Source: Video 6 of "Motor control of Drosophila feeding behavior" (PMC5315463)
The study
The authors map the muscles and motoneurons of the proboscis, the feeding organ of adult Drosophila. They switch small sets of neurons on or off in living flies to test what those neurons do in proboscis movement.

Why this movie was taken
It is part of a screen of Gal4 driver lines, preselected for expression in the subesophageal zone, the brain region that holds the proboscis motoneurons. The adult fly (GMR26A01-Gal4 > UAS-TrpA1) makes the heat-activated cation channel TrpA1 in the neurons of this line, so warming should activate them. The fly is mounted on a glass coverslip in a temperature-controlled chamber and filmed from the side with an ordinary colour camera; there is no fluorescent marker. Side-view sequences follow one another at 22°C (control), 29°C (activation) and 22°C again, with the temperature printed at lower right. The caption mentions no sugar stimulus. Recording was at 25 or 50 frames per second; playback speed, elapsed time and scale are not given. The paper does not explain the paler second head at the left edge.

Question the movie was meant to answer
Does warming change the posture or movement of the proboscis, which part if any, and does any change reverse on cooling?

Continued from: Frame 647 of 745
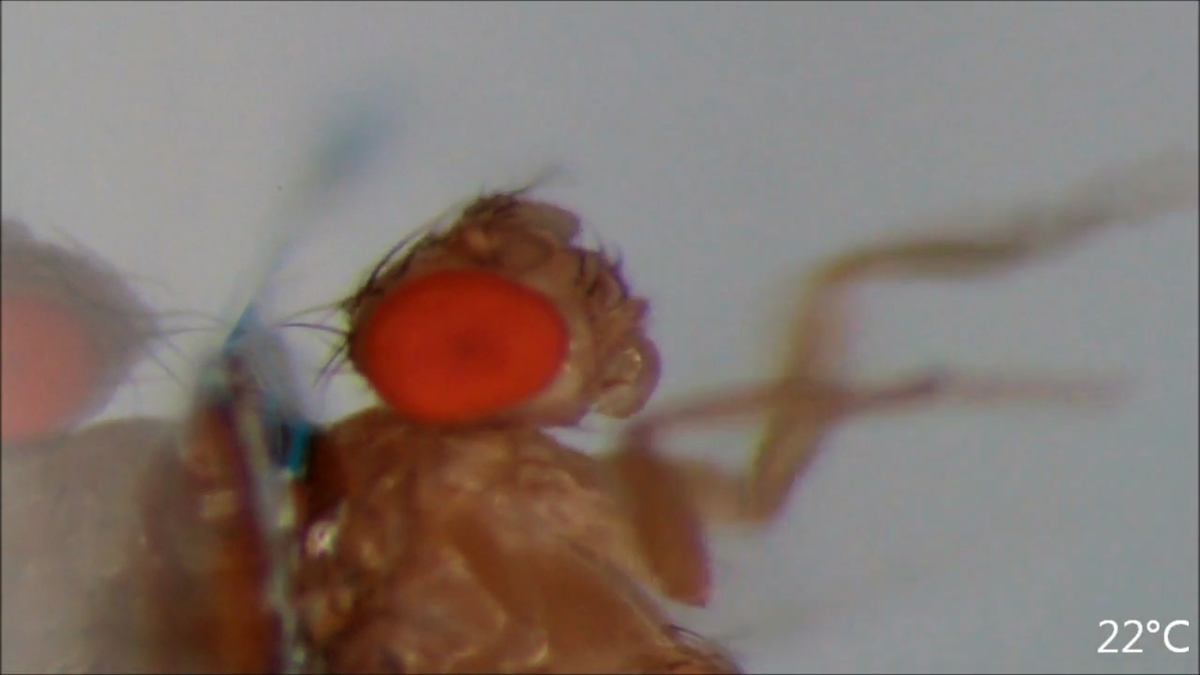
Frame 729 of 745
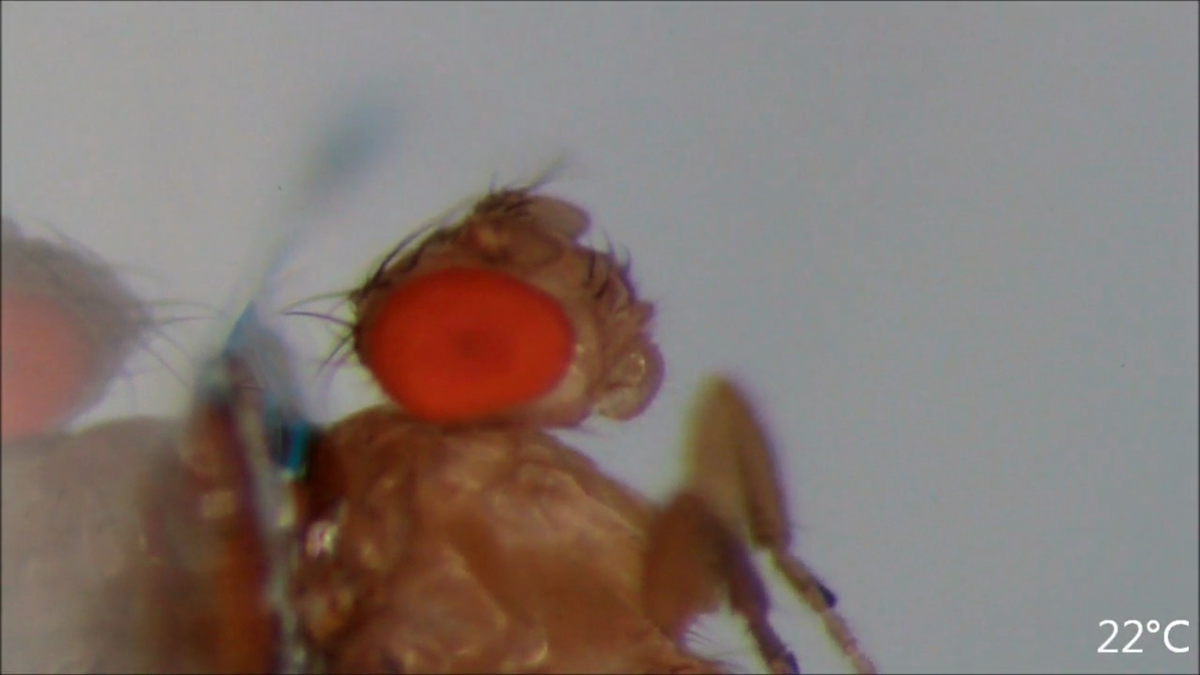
The fly's leg circuits shift from vigorous reaching to a nearly quiet, tucked posture, while the proboscis stays folded at 22°C. The forelegs first swing and cross in front of the head much as before, then both are drawn in below the head and their movement slows sharply. The quiet is broken once: one foreleg flicks up until its femur stands before the face, reaches forward, and folds back while its partner stays tucked. The knee then closes gradually and its tarsus sinks beside its partner, so flexor tone probably holds the legs while small distal adjustments continue. Dark patches on the first tarsal segments of both forelegs support the sex comb reading, and so a male.

This calm, folded-leg state resembles the 29°C sequence, but here the creased lobe stays against the face. Leg quiescence therefore does not by itself bring out the proboscis, and its return after cooling weakens my guess that the labelled neurons suppress leg activity. Loss of extensor drive as TrpA1 closes still best fits the retracted proboscis.

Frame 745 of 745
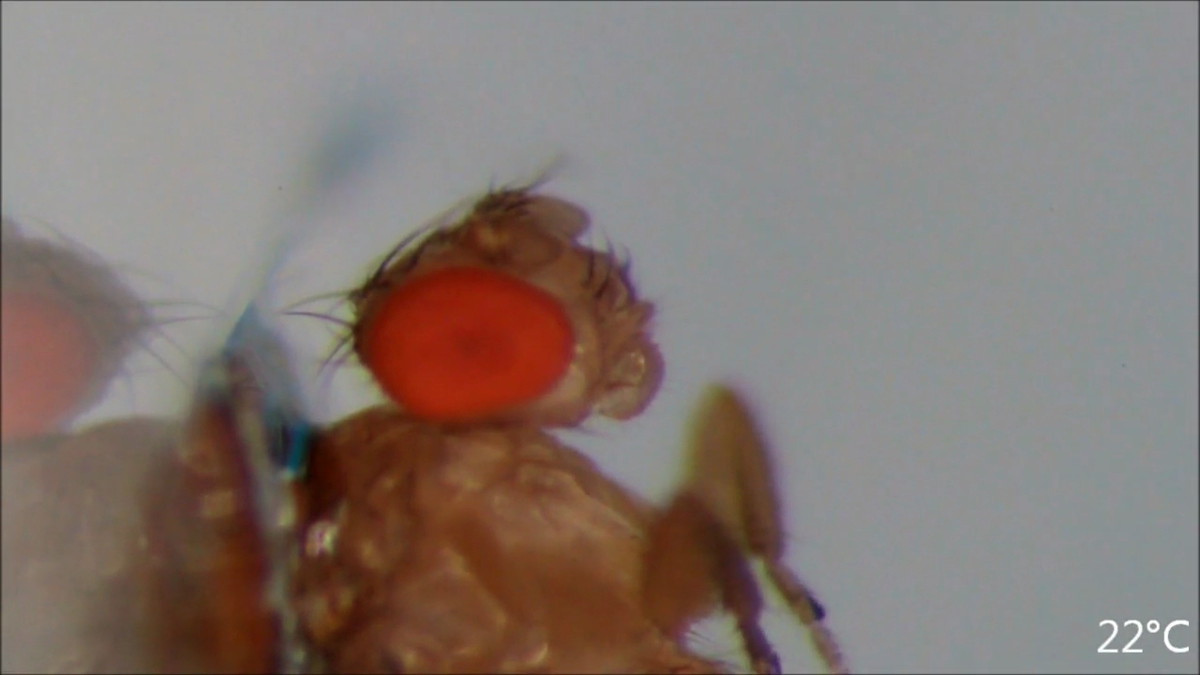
The fly ends the recording in a quiet, tucked posture, with the proboscis folded at 22°C. Low-level leg motor activity persists. The raised knee sinks slightly, while the first tarsal segment with its dark sex comb swings in toward the body, pauses, then moves partly back out. Flexor tone probably keeps the femur and tibia folded while small changes in drive to the distal muscles adjust the tarsus.

The head is still, and the creased haustellum-labella lobe stays against the face with open space in front of it. The proboscis therefore rests folded without leg support or ongoing struggling.

Across the sequences, this fly holds a partial extension at 29°C, mainly an unfolding of the haustellum with the rostrum largely in the head and no clear labellar spreading, and the posture reverses on cooling. This fits TrpA1-driven tonic activation of a haustellum-extensor pathway. One fly without a heat control cannot rule out temperature alone or tell whether motoneurons or interneurons are responsible.

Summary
The fly's proboscis folds and unfolds through opposing muscles driven by motoneurons in the subesophageal zone. TrpA1 should depolarise the GMR26A01 neurons at 29°C and close at 22°C. Times are frame numbers because elapsed time is not given.

In the first 22°C sequence (93–299), the fly, a male by his sex combs, swings his forelegs, sometimes reaching the glass behind his head, and turns his head with his neck muscles, yet the haustellum-labella lobe stays folded against the face. From the first 29°C view (301) until the cut back to 22°C (541), the proboscis is held out. The haustellum is unfolded and its tip lies about twice as far from the eye; the palps stay near the face, so the rostrum remains largely in the head, and the labella show no clear spreading. The haustellum only bobs slightly, which fits tonic extensor drive.

After the cut (541), the proboscis is folded again. It stays so through vigorous leg activity (541–685) and a final quiet, tucked-leg posture broken by one foreleg flick (near 705). Both transitions fall at cuts, so extension and retraction themselves are unseen.

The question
The movie answers this for one fly. Posture differs with temperature: the proboscis is folded at 22°C (93, 217), held out at 29°C (301–539, clearest near 383 and 501), and folded again at 22°C (541–745). The change is a sustained posture, not repeated extension, and it reverses.

The part that moves is mainly the haustellum. It swings away from the face and uncovers the palps, whereas in the same study's 18B07 > TrpA1 fly the rostrum swings out carrying the palps and the haustellum stays folded. Slight rostrum protraction cannot be excluded, and labellar spreading is not evident. A TrpA1 effect is the likely explanation. One fly without a heated genetic control cannot exclude heat itself, but the study's 26A01 > Chrimson fly also unfolds its haustellum in red light and refolds afterwards, which argues against heat alone. This movie cannot separate motoneurons from interneurons; in the companion movie with chaGal80, which should remove cholinergic neurons from the driven set, light still brings the haustellum out, so those neurons are probably not needed.

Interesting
1. The fly unfolds one joint without the rest of the feeding sequence (301–539). Other work found one motoneuron type, mn4, that extends the haustellum without moving the rostrum (PMC7316511), so the line may drive this or an upstream cell. I am confident of the posture, not of the cell. Activating single labelled neurons while imaging calcium in each proboscis muscle would test this.

2. Leg activity and proboscis posture vary independently. Close foreleg passes at 22°C do not trigger extension (217, 579–615), the extended proboscis outlasts leg bursts at 29°C (301–345, 409–431), and quiet legs at 22°C leave it folded (299, 745). I am confident of the dissociation. Warming flies with immobilised or amputated forelegs would test whether leg input matters, and scoring leg movement in many flies with heat controls would test any effect on leg circuits.

3. The forelegs switch from partly paired strokes (591–631) to mostly out-of-phase reaching (647). Coupling between left and right leg circuits may be flexible. Confidence is low because blur hides leg identity. High-speed, two-view joint tracking, with and without a foothold, would test it.

